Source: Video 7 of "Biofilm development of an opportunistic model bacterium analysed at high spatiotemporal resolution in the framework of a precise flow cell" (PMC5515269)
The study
The authors built a precise flow cell with a hyperbolic channel and a removable glass coverslip, and used live confocal microscopy to follow Pseudomonas putida OUS82 on the surface under defined flow, at 36 positions per run.

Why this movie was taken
It compares one position (7a, in the widening part of the channel) at four flow rates. The bacteria express GFP constitutively (green). Four panels, each labelled with its flow rate per inlet: 0.1 (top left), 0.5 (top right), 1.5 (bottom left) and 4.0 ml/h (bottom right). M9 medium, 24 °C; the paper's convention is flow from right to left. Z-stacks of 12 to 16 slices, 0.78 µm apart, were taken every 10 min; how they were projected here is not stated. Each panel has its own clock (h, min), and the runs end at different times, from 8 h 20 min to 12 h 20 min. Each window is about 213 µm wide; scale bar 20 µm.

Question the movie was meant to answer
How do the number, size and arrangement of bacteria and clusters on the surface change over time, and does this differ between flow rates?

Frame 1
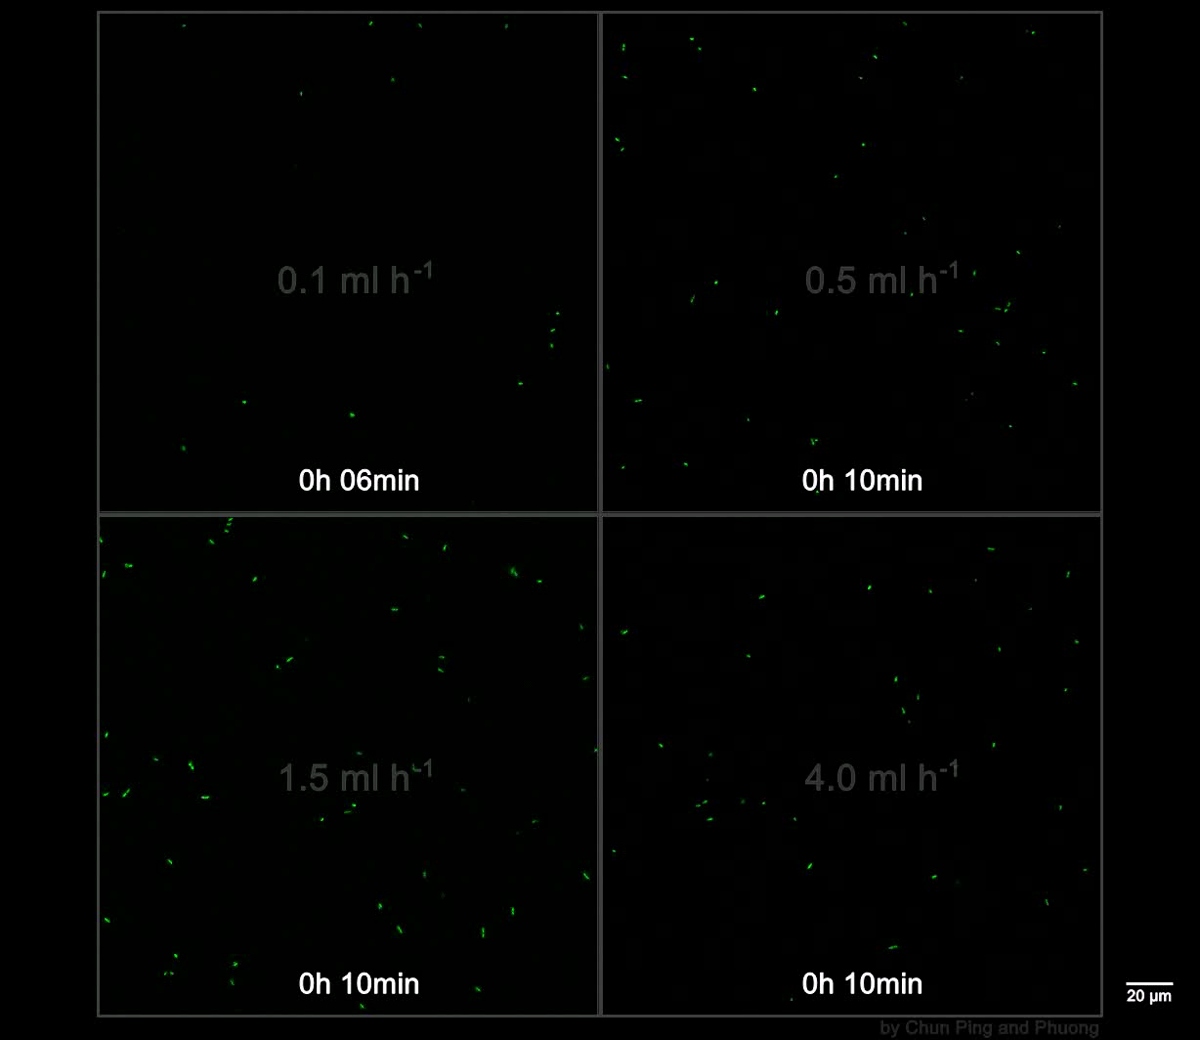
Pseudomonas putida is beginning to colonise glass: each GFP-bright speck is a single rod, or a pair just dividing or lying close together, that has settled on the coverslip. GFP is made constitutively, so it reports where cells are rather than a switch to biofilm life. From other work, this species swims with a tuft of polar flagella, first attaches reversibly, then holds on through the large surface adhesin LapA, which is retained when cyclic-di-GMP is high. Attached cells can then divide into clonal microcolonies, move and regroup, or leave; starved P. putida biofilms are known to release their cells.

Flow pulls on this balance in several ways. It delivers carbon source and oxygen, carries away swimmers and secreted products, and exerts shear on attached cells. The four rates, spanning 40-fold, test which effect dominates.

At about 10 min, all four populations are sparse and largely solitary, with a few close pairs or short groups and no microcolonies. Roughly a dozen cells occupy the 0.1 ml/h field, against about 30 to 50 in each of the others. That gap probably reflects inoculation and chance attachment more than growth, as there has been too little time for much division. The rods show no obvious common alignment, even at 4.0 ml/h.

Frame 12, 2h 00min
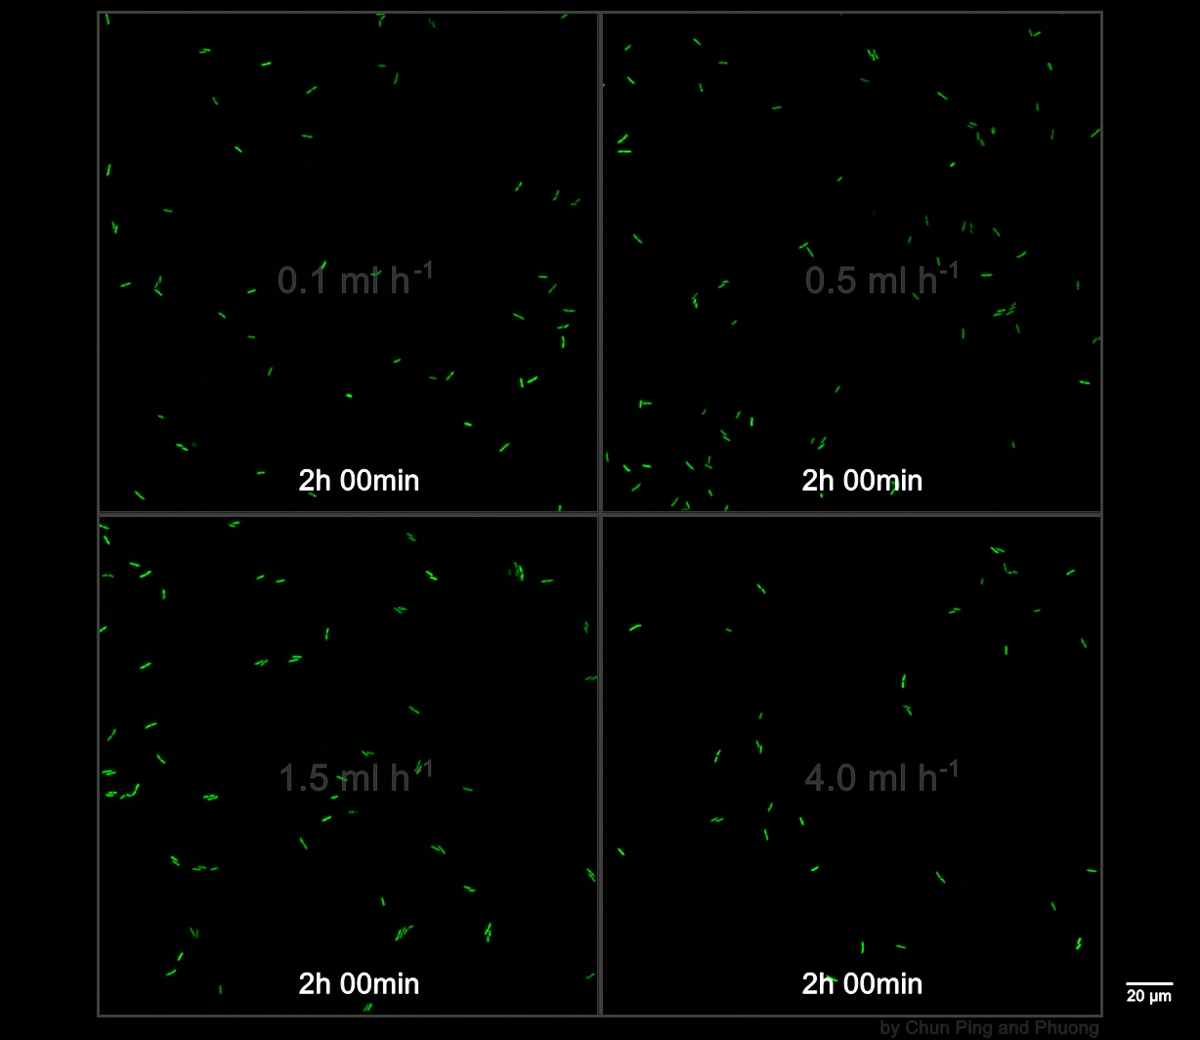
The attached P. putida are growing before they multiply much. Early on most are short specks; by 2 h they are rods roughly twice as long, at all four flow rates. Small, probably nutrient-limited inoculum cells seem to be leaving lag and rebuilding mass in fresh medium. Division is just starting, as some rods now lie as side-by-side or end-to-end pairs, clearest at 1.5 ml/h, where many founders have held their places for about an hour. Such pairs suggest daughters staying attached, the first step toward clonal microcolonies.

Recruitment differs with flow. At 0.1 ml/h cells rise from about a dozen to around 50, many on previously bare glass, so arrival, not division alone, fills the gap; slow washout of the inoculum probably prolongs it. At 0.5 ml/h most newcomers settle within the first 50 min. At 4.0 ml/h the population stays near 30, with some early settlers gone, now the sparsest. Faster clearance of swimmers or shear could explain this, but one field cannot separate them from chance.

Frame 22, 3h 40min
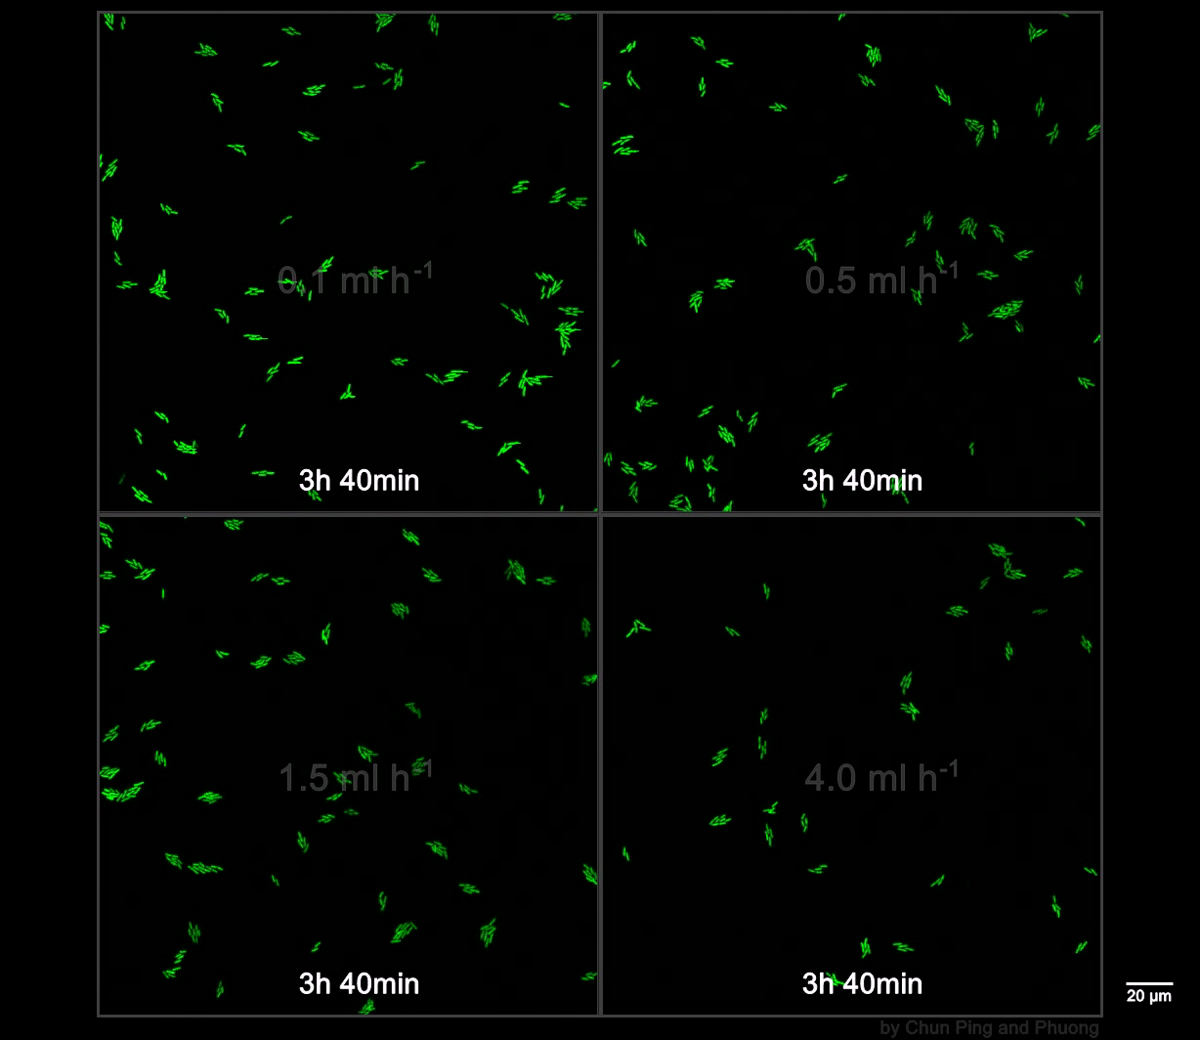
The attached *P. putida* have moved from regrowth into repeated division. At every flow rate, most founders that were single rods or pairs at 2 h are now clones of about two to eight cells on the same spot. That is roughly one to two doublings in 100 min, so division has overtaken arrival as the main source of new cells. At 0.1 ml/h, however, arrival continues: close to 20 further sites are occupied on glass bare at 2 h, beside the roughly 48 already there, and some of these newcomers have already divided. The faster flows gain only two to six. Slow flow probably keeps swimmers near the surface longer, so it goes on adding founders.

Daughters often lie side by side in staggered bundles instead of end-to-end chains, so each clone keeps much of its founder's orientation. Probably, elongating sisters held to the glass push past each other while adhesion, perhaps through LapA, keeps them together.

Clones at 1.5 ml/h often reach four to eight cells, while many at 4.0 ml/h have two to four. The earlier pairing at 1.5 ml/h could explain this without faster growth. Nearly all founders at 4.0 ml/h stay, so shear is not stripping established cells. Division is uneven too: one rod at 1.5 ml/h stays single.

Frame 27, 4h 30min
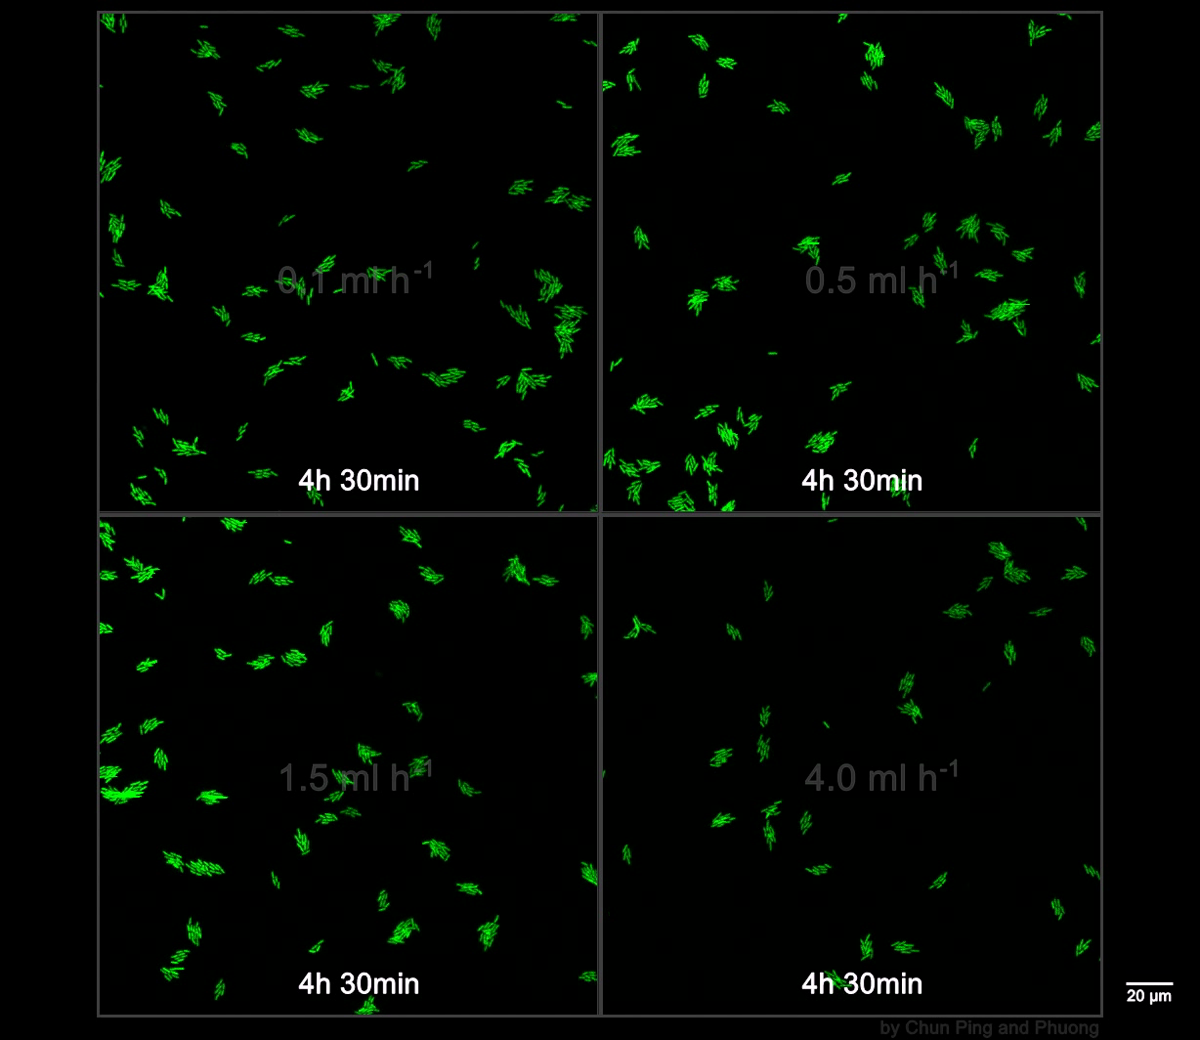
The attached *P. putida* clones have gone through most of another division round in 50 min at all four flow rates: clone footprints grow about 1.7- to 1.85-fold, a doubling time near an hour, so many clones of two to four cells are now about four to eight and the larger ones exceed ten. The pace is the same at every flow and suggests cells still have enough carbon and oxygen, even at 0.1 ml/h. The lagging rod at 1.5 ml/h has finally divided, its daughters splayed in a V, so it was delayed, not dead.

Because daughters stay put, clones spread into flat-looking rafts of rods, and close neighbours begin to meet, as at 0.1 and 1.5 ml/h. Larger clusters therefore start to combine several founders through growth, without visible migration.

Lone rods also appear on bare glass at every flow rate, about a dozen at 0.1 ml/h and only a few elsewhere. They could be newcomers or cells shed from clones elsewhere. At 4.0 ml/h the established clones all persist, so the sparser cover still reflects fewer founders. Panel-wide brightness shifts probably reflect focus, not GFP expression.

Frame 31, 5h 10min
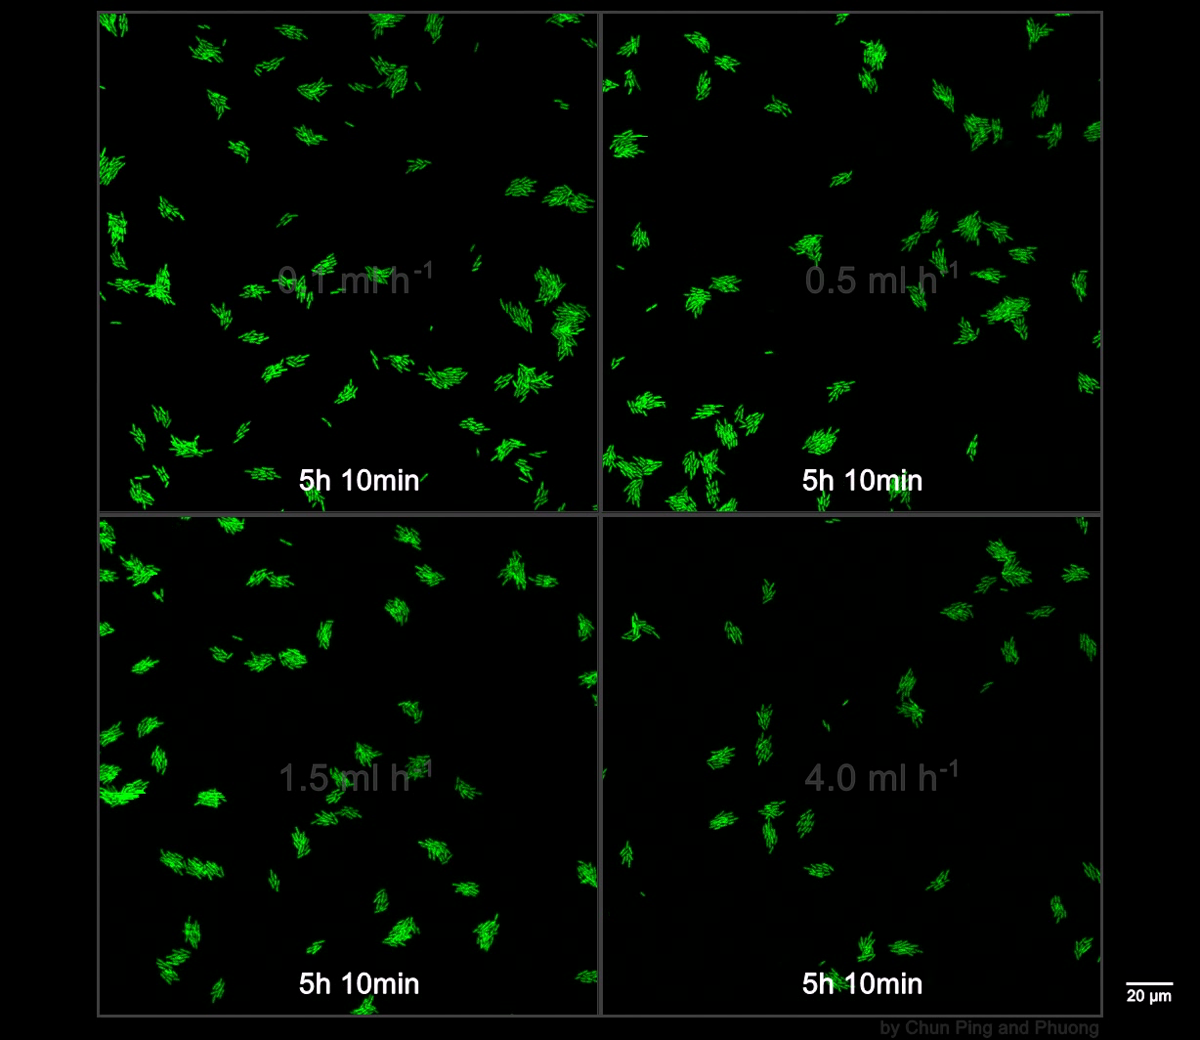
The *P. putida* clones keep dividing in place at all four flow rates. Over 40 min a typical clone's footprint grows 1.5- to 1.6-fold while the rods inside stay about as tightly packed as before, so daughters mainly extend the raft sideways instead of crowding into it. That again fits a doubling time of about an hour. In the paper's own volume plot, biovolume at this position rises by nearly the same factors, so the rafts are probably still mostly one cell thick, though this view cannot show height.

Growth is now joining founders' clones into mixed clusters: neighbours merge at 0.1 and 0.5 ml/h, and even in the sparse 4.0 ml/h population two pairs have come into contact. Founder spacing therefore helps set cluster size. The late-starting V at 1.5 ml/h is now a small group, so its lineage is dividing.

Solitary cells keep appearing on bare glass, most often at 0.1 ml/h, where one remains for about 30 min. They are probably newcomers or cells released elsewhere. At 0.5 ml/h, a long solitary rod gives way to a shorter one, perhaps because one daughter left after division. No established clone is lost, even at 4.0 ml/h.

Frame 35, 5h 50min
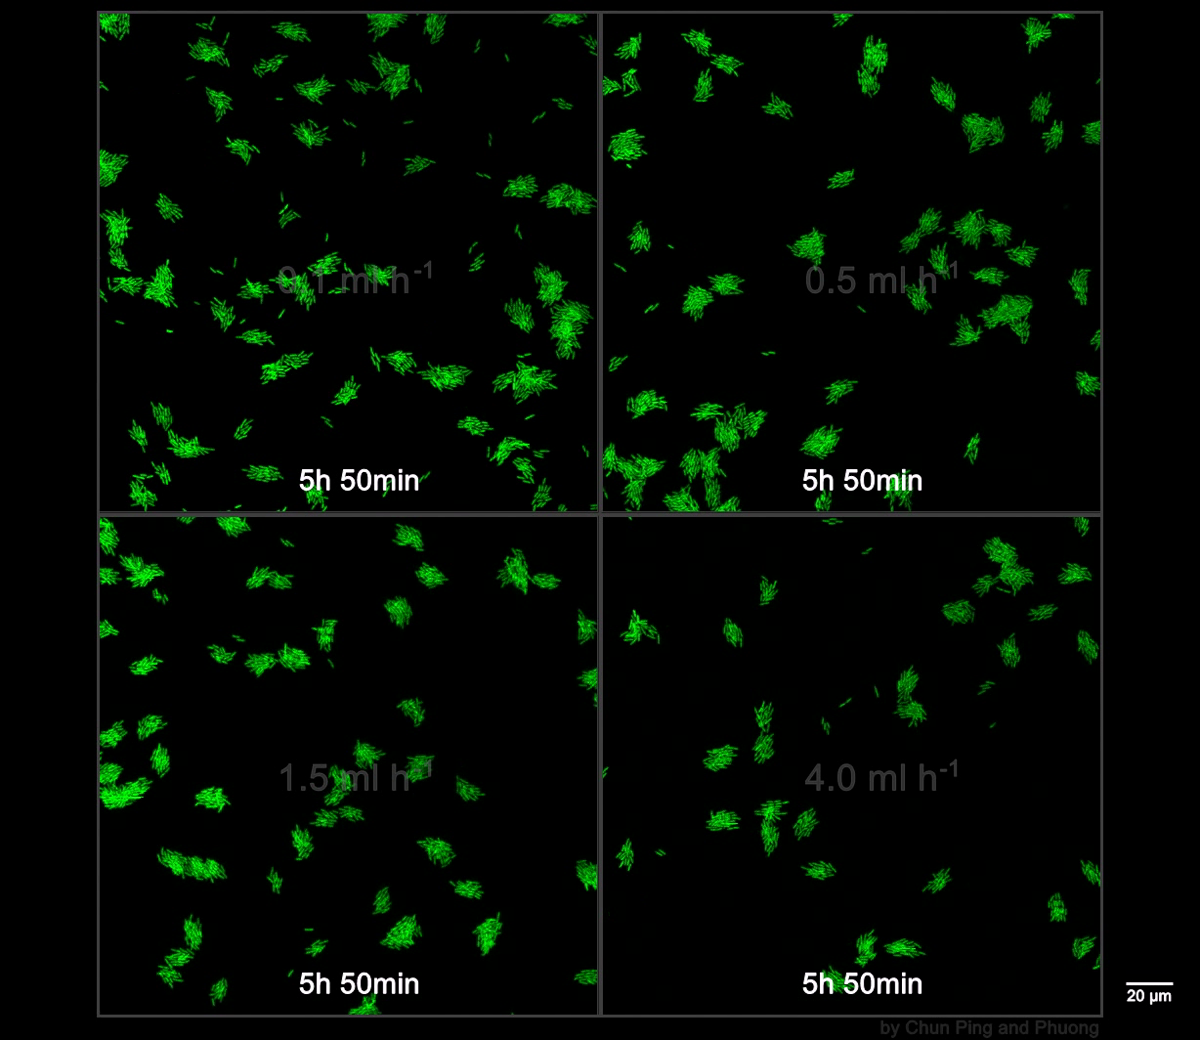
At 0.1 ml/h, colonisation of bare glass has picked up again. *P. putida* cells appear singly or in small groups between the clones, building over the 40 min to roughly two or three dozen. The faster flows gain only a few. Too far from any clone to have been pushed out by growth, these are probably daughters that detached upstream or nearby and resettled. Slow flow would favour this by leaving swimmers longer near the surface. Some come and go, but others stay for 20 to 30 min, so attachment is a mix of brief and lasting.

One 0.1 ml/h clone loses part of its edge late in the interval, which fits local shedding. Nearly all the others stay intact, so this is not mass dispersal and does not yet indicate starvation.

Elsewhere, in-place growth dominates. Clone footprints widen another 1.4- to 1.5-fold at all four flows with packing inside unchanged, so rafts still grow outward and neighbours fuse at 0.5 and 1.5 ml/h. Clones at 4.0 ml/h widen at the same pace, without visible stripping.

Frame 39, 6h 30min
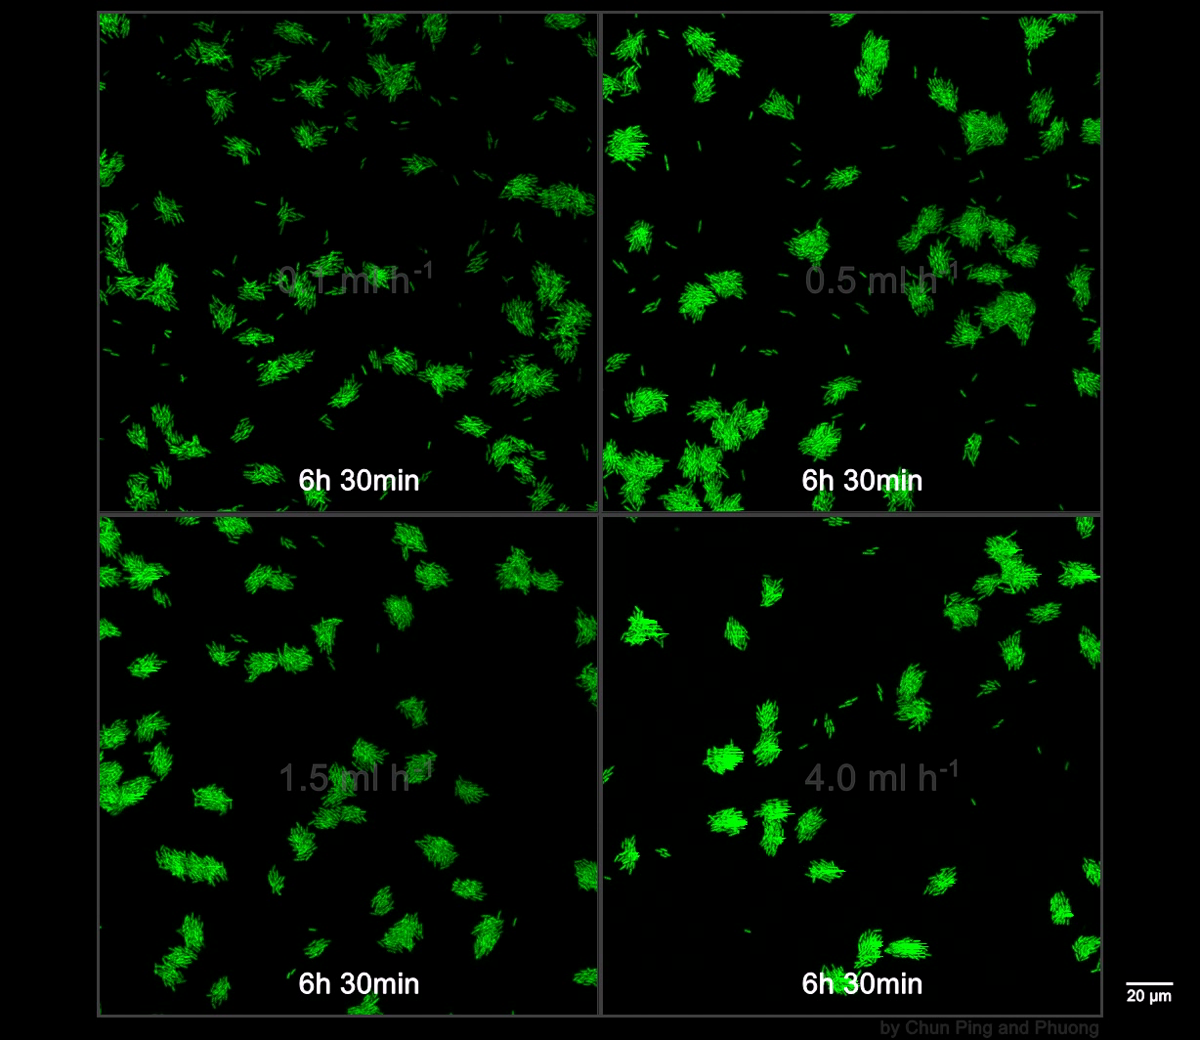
At 0.5 ml/h, *P. putida* now shows the scattered settling seen earlier at 0.1 ml/h. Bare glass stays nearly empty until about 6 h 20, then gains several dozen mostly single rods within about 10 min. Division at the few existing solitary cells cannot supply that many so widely, so these are probably daughters released from clones, many outside this field, that have reattached. The later start fits faster washout, but one field per rate cannot prove it.

At 0.1 ml/h singles remain plentiful while clones widen only about 1.3-fold over 40 min, less than the roughly 1.4-fold elsewhere, and several look looser, notably late, when a large cluster frays at its edge. Cell loss there may now be offsetting division. A falling local supply of carbon or oxygen could favour it, though no nutrient signal is visible.

At 1.5 ml/h clones still widen at nearly their earlier pace and stay tightly packed, with few newcomers. The 4.0 ml/h panel held its 5 h 50 image until 6 h 30, so its jump spans 40 min: clones are wider, small groups have gained cells, and only a few singles arrived. Its brightening is panel-wide, so it need not mean more GFP.

